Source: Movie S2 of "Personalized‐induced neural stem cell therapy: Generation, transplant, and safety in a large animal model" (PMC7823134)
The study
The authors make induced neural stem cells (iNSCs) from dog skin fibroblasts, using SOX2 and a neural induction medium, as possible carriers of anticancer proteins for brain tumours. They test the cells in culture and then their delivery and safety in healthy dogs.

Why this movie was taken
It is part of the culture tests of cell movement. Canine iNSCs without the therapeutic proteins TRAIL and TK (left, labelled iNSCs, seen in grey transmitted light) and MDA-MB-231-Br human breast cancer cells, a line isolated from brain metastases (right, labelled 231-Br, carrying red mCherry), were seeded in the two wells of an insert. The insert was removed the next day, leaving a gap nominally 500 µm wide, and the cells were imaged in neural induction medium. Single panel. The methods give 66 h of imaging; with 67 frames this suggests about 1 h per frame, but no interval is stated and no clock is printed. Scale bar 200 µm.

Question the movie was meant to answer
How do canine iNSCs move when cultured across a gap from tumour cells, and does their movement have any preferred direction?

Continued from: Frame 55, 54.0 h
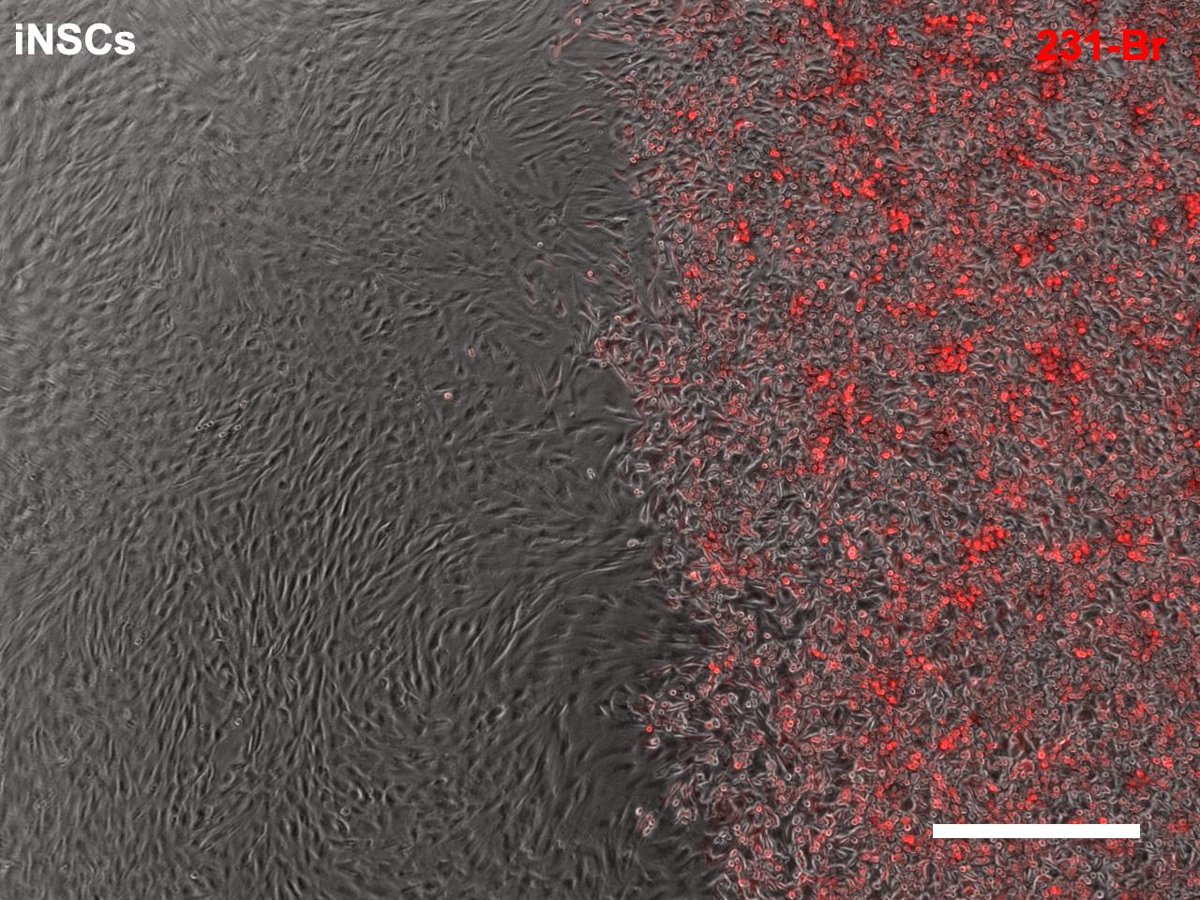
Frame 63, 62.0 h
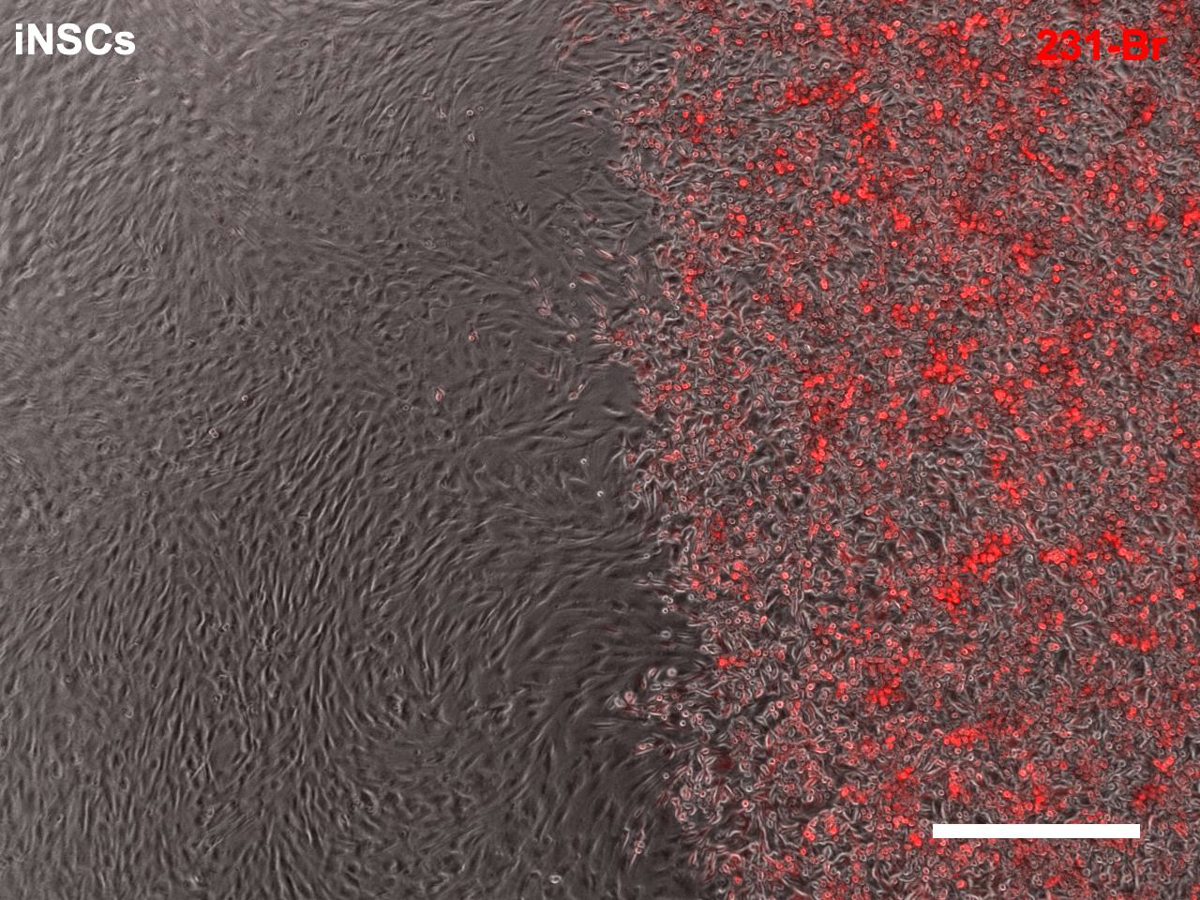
The two populations remain locked at their border, and the small net change now favours the cancer cells. At the lower margin, cancer cells project roughly 20–30 µm farther toward the iNSCs, while the iNSC fan keeps its axis without pushing the tumour edge back. Cell division is part of the drive. In iNSC territory, the stray mCherry-positive cell that rounded at 54 h became a rounded pair an hour later and respread almost in place by about 60 h. Its sister rounded by 59 h and is splitting at 62 h. Both descend from the stray that divided at about 29 h, so these cells cycle in roughly 26–33 h while surrounded by iNSCs. Proliferation in the denser tumour at a similar pace would push its edge outward, although migration may contribute too.

The wedge at the fan's tips opens again early in the interval, then largely refills by 62 h. This weakens the idea of steady iNSC invasion and fits cancer cells repeatedly parting and repacking, though unlabelled iNSCs could still be mixed in.

In the upper border, several faintly mCherry-positive cells now sit loosely ahead of the tumour protrusion, probably having left it to crawl singly. The iNSCs stay oriented toward the tumour and creep toward it at a fraction of a micrometre per hour, without visible net entry, so preferential attraction remains unproven.

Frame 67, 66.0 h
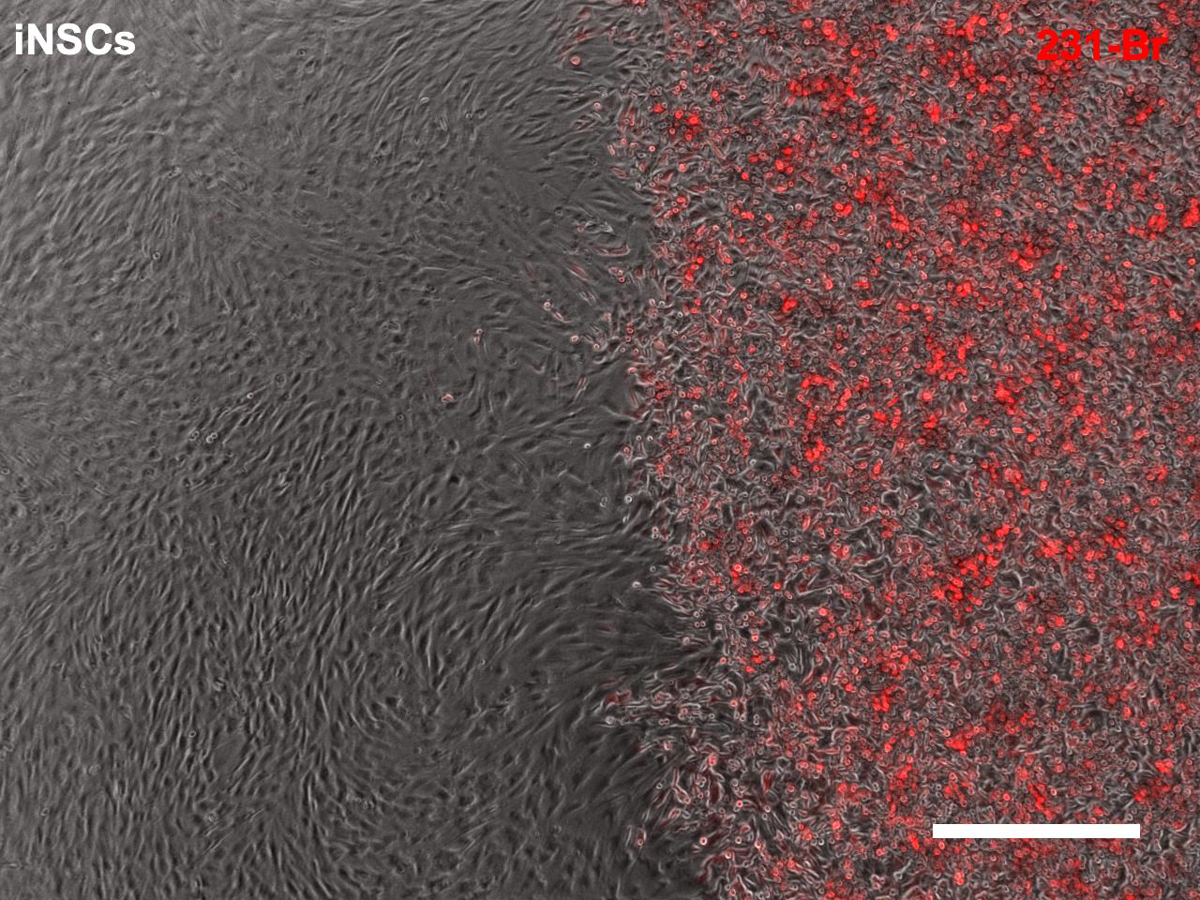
The iNSC fan makes a small local gain at the end: its tips enter a wedge reopening in the lower tumour margin, roughly 20 µm beyond their position at 62 h. The wedge grows over most of these hours, and its streaked texture runs on from the fan, so aligned iNSCs are probably filling space as cancer cells part. Similar wedges have refilled before, and the movie ends before showing whether this one lasts.

Just below, the cancer-cell projection holds its ground, and deeper dark spaces show cells still reshuffling. The stray mCherry-positive cells in iNSC territory, now including recently divided pairs, barely move, as expected in a crowd.

Over the whole movie, iNSCs mostly spread into free space, then aligned toward the tumour in one sector and kept a slow drift toward it after contact. That is compatible with attraction, but free space and crowd alignment could produce much of it. Unconverted fibroblasts facing bare substrate also form converging aligned streams, without a steady drift (Movie S1), and fibroblasts facing the same tumour cells leave their gap partly open after a similar number of frames (Movie S3). The iNSCs are therefore the more mobile cells here, but iNSCs facing an empty gap or non-tumour cells would be needed to isolate a tumour signal.

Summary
The system is two crawling populations that spread into free substrate and then constrain each other at contact. At 0 h, loose spindle-shaped iNSCs, some already in the gap, faced a denser cancer edge. By 18 h (times assume about 1 h per frame), iNSCs had filled most of the lower gap while the tumour edge there barely shifted. The upper gap filled more slowly and from both sides, with a thin patch persisting at 36 h and iNSCs reaching the tumour edge in places by 45 h. From about 27 h, iNSCs in the lower half formed a fan of aligned cells pointing at the tumour. After contact the border nearly stalled, but iNSCs beside it kept drifting toward the tumour, at about 0.5 µm/h after 36 h. Cancer cells opened and refilled spaces and kept dividing, tumour mCherry per area rose roughly 2.5-fold, and much of their edge ended several tens of micrometres nearer the iNSCs. Between 62 and 66 h, the fan's tips probably entered a reopening wedge by about 20 µm. Distances use the printed bar, which may read short.

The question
Partly answered. The iNSCs move as individual, elongated, frequently turning cells that fill space as a loose crowd, and their net movement near the border is toward the gap and tumour throughout, with none deep in the layer. Later, one sector aligns toward the tumour (27 to 66 h), but other regions keep different orientations, and only the last frames suggest a small local entry. Fibroblasts facing the same tumour cells show almost no such drift and leave their gap partly open (Movie S3), so iNSCs advance more readily. Yet starting layouts differ, and fibroblasts without a tumour also form aligned streams (Movie S1). Net displacement therefore has a direction, but preference for tumour cells is not shown: no iNSCs face an empty gap, and unlabelled iNSCs cannot be followed among cancer cells.

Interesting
First, iNSC alignment in the lower half strengthens as the gap fills (0, 36 and 66 h), but near the upper border it weakens late. Fibroblasts alone also gain order in places (Movie S1), so crowding may suffice. Measure local orientation against density, with iNSCs facing tumour, fibroblast or empty wells.

Second, one stray mCherry-positive cell crawled about 110 µm from 9 to 18 h, then slowed sharply among iNSCs, divided at about 29 h, and its two daughters divided at about 55 and 62 h. The iNSC layer seems to confine cancer cells without stopping their cycle, as might be expected of iNSCs lacking TRAIL and TK. This is one lineage. Track many on iNSCs, on fibroblasts and alone.

Third, iNSCs drift toward a border that itself moves toward them, while spaces and a wedge at the fan's tips open and refill (36 to 66 h). The iNSCs may be compacting, or some may be slipping among cancer cells. The drift is measured; its outcome is a guess. Label iNSC nuclei, and perturb adhesion or contractility in each population separately.

